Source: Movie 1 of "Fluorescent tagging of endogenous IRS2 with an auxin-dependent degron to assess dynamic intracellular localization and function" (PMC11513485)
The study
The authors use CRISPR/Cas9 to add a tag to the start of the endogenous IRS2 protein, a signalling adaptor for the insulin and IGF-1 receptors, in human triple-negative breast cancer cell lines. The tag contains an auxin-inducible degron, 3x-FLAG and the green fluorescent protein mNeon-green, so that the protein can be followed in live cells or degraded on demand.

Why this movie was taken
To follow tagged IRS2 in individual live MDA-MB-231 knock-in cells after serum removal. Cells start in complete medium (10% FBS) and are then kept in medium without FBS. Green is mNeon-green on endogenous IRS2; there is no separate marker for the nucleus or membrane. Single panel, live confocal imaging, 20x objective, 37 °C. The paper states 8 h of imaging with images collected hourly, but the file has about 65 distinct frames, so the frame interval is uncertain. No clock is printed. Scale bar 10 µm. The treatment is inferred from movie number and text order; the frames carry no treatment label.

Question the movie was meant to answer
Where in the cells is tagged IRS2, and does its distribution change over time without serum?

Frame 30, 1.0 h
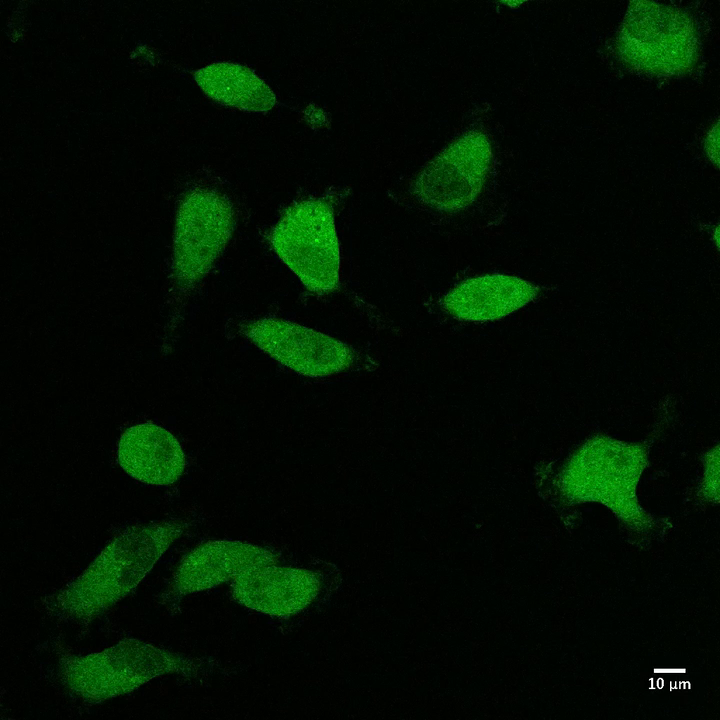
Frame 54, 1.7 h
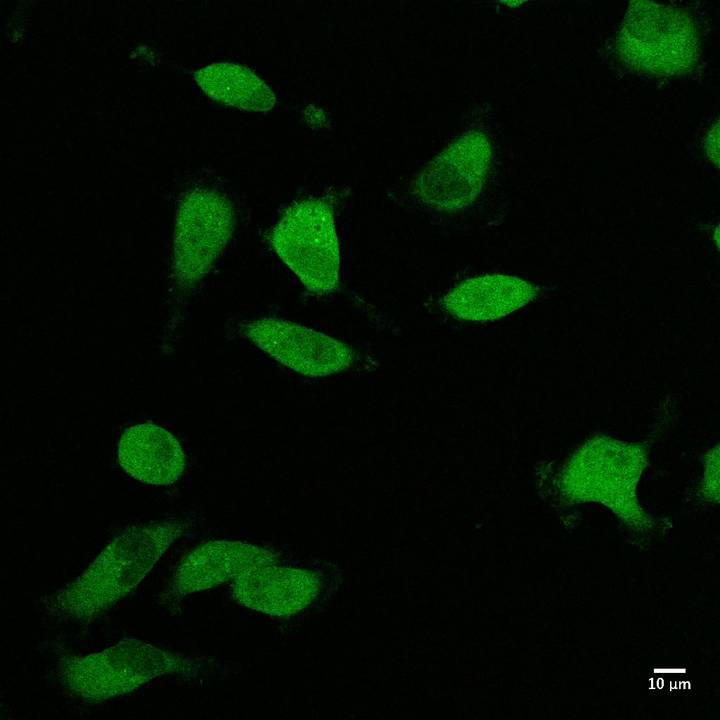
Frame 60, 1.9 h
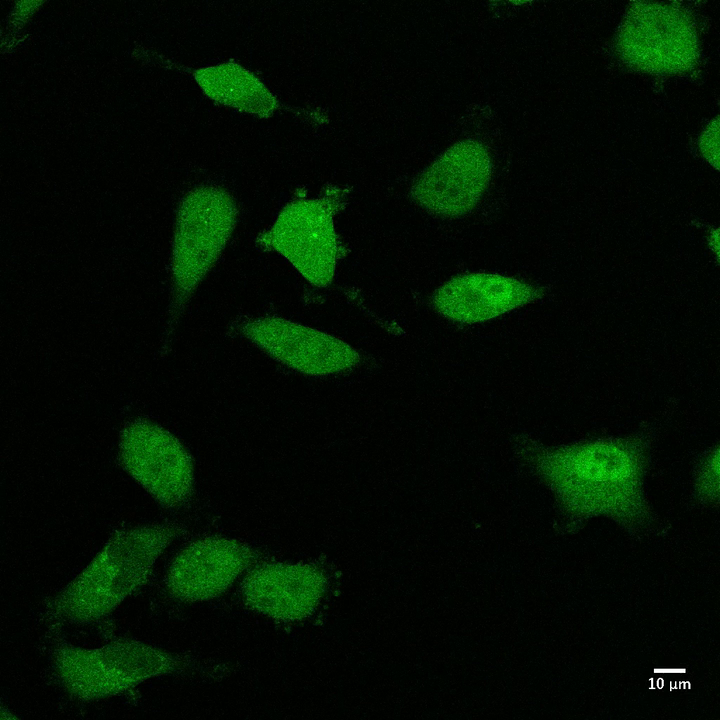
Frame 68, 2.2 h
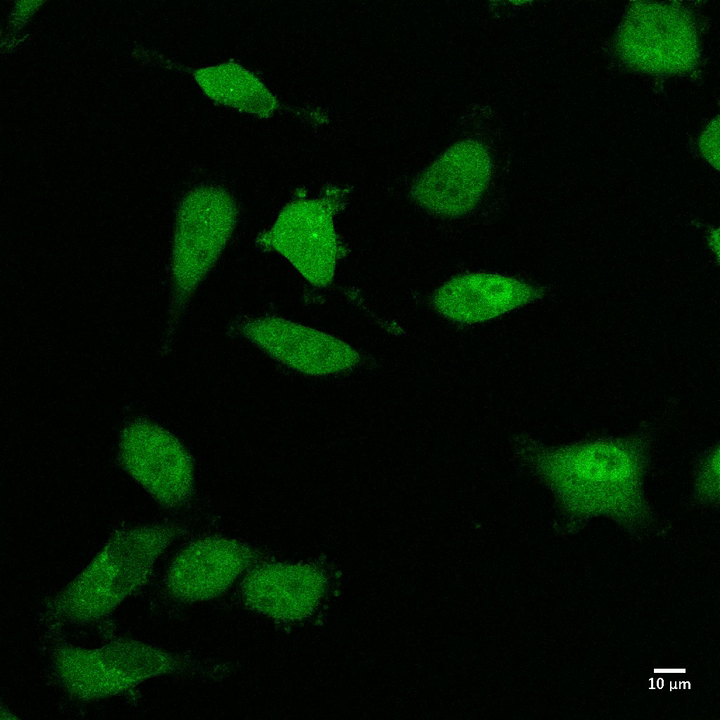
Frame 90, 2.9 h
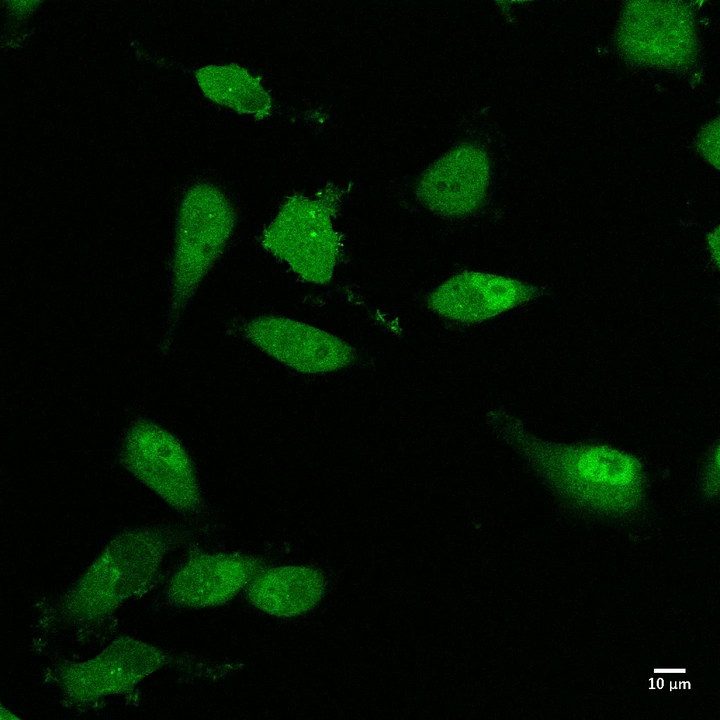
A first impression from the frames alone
Endogenous IRS2 moves from cytoplasm-dominant to a sustained nuclear enrichment that differs between neighbours. Seen: nuclei dimmer than or equal to cytoplasm at the start become brighter than cytoplasm by 1.9-2.9 h in some cells and later in others. They stay bright through the last image, while the two flat cells keep dim nuclei in the same section. Established: IRS2 is mainly described as a cytoplasmic adaptor, and the tagged protein is too large to diffuse freely through nuclear pores. Inference: import, export or nuclear retention is reset cell by cell. Serum loss is only one candidate; medium change, warming, light exposure or cleavage of the tag are others.

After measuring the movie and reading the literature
Starved cells move IRS2 into the nucleus
After serum is removed, 8 of 12 followed breast cancer cells come to hold more of the signalling protein IRS2 in the nucleus than around it while at least 3 do not; the source paper already reports and plots this gain.

IRS2 is an adaptor that carries signals from the insulin and IGF-1 receptors and is mostly described in the cytoplasm. The first reader saw it move into the nuclei of most cells in this serum-removal movie while some neighbours kept dark nuclei.

The pixels bear this out. The movie is nine images, one per hour, each repeated for about 30 frames. Of twelve followed cells, eight end with nuclei brighter than cytoplasm, three (A, I, L) do not, and one (C) cannot be scored. Six of the eight can be measured from the start: K goes from a nuclear/cytoplasmic ratio of 0.48 to 1.92, H from 0.74 to 1.79, F from 0.56 to 1.54. Moving the measuring discs at random does not remove the gain in any of these six. E and H cross 1.2 by image 2, F only by image 5. Nuclear and cytoplasmic signals move oppositely in cells such as K and H, so fading is not the cause. D is less sustained, and with one section and no nuclear dye, focus affects single values.

What the movie cannot test is cause. There is no mock medium change. In Movie 2, where serum is restored, only two of four cells I tried could be used; both fell (2.54 to 1.94 and 2.11 to 1.50). In Movie 3, with an export blocker, one cell rose from 0.57 to 3.66 and one stayed nucleus-poor.

The source paper fills that gap and already owns the finding. It cites this movie for the nuclear increase, plots ten individual cells at 0 and 8 h including low responders, shows the reversal in ten cells, and marks two of the same accumulating cells. Untagged full-size IRS2 also enters the nuclear fraction on starvation, so a cleaved tag is not needed. PI3K inhibition, leptomycin B and deletion of a predicted export signal each raise nuclear IRS2. The authors leave import and cytoplasmic retention open.

What remains is small. Nobody explains the cells that do not respond. In this field those cells, plus C, develop bright cytoplasmic foci, separating them from the eight accumulators at images 3 to 7. This was noticed afterwards, does not correlate significantly with the nuclear ratio, and similar foci appear in Movie 2 cells given serum, so they are not a starvation response as such. A later paper using the same tag finds IRS2 at centrosomes in metaphase but diffuse in interphase, leaving the foci unidentified. The main finding is real, well explained and already published.

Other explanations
1. Focus or cell shape. For: cells spread and re-round, one section, D and C ambiguous. Against: dim and bright nuclei sit in the same section, and nuclear and cytoplasmic signals move oppositely. Under 10% as the whole explanation. A Z-stack is the missing test.
2. Light, warming or time alone. For: no mock control; my reversal evidence in Movie 2 is just 2 cells. Against: the paper's 10-cell reversal plot and the unimaged lysates of Fig. 3C. About 5%.
3. Cleaved mNeon-green. Against: untagged full-size IRS2 also becomes nuclear (Fig. 3C); fusion runs near 250 kDa (Fig. 2A). Those blots are cropped and no fractionated knock-in blot is shown, so some free tag is not excluded. About 3%.
4. Bright area is not the nucleus. Considered for E, J, K. Against: nucleolus-like voids in E and K and puncta confined to the dim side in E and J. About 10% for J, less for the others.
5. Recovery from rounding or cell-cycle stage. G was round at image 0. Could affect timing; about 10% as a contributor, untested.

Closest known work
PMC11513485 (opened): the source paper. Same movie, same finding, same proposed mechanism. What is left as new is only the hourly timing per cell and the foci in the non-accumulators.
PMC13187025 (opened at keyword passages): same tagged protein in SUM-159; diffuse cytoplasmic in interphase, enriched at spindle and centrosomes in metaphase. No starvation-driven nuclear entry in the passages read.
PMC3941584 (opened at keyword passages): part of the related IRS-1 is nuclear; imaging used IRS-1 with an added nuclear signal. Different protein, no starvation time course.
PMC8143631 (opened at keyword passages): IRS2 as an APC/C substrate; no nuclear entry of IRS2 in the passages returned.
PMC11455965 (not opened, abstract opening): serum starvation and nuclear shuttling of CapG in single breast cancer cells; different protein.

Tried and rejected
Frame-interval doubt: settled, 9 images. Saturation: Movie 1 nuclear discs have a highest mean of 221 above background, and N/C is within-image. Bleaching: about 9% loss, cannot raise nuclei. Disc placement: jitter does not remove the gain in 6 of 6 accumulators tested. Bright crescent as cytoplasm in E, J, K: judged unlikely. Starting N/C as predictor: no clear relation. Spot index versus N/C: not significant. Foci specific to starvation: rejected, seen in Movie 2. Withdrawn values: Movie 2 cell T (wrong cell at the end), R at image 8, P at image 4; main G at images 2 and 4. Seven searches returned no other report of starvation-driven IRS2 nuclear entry.

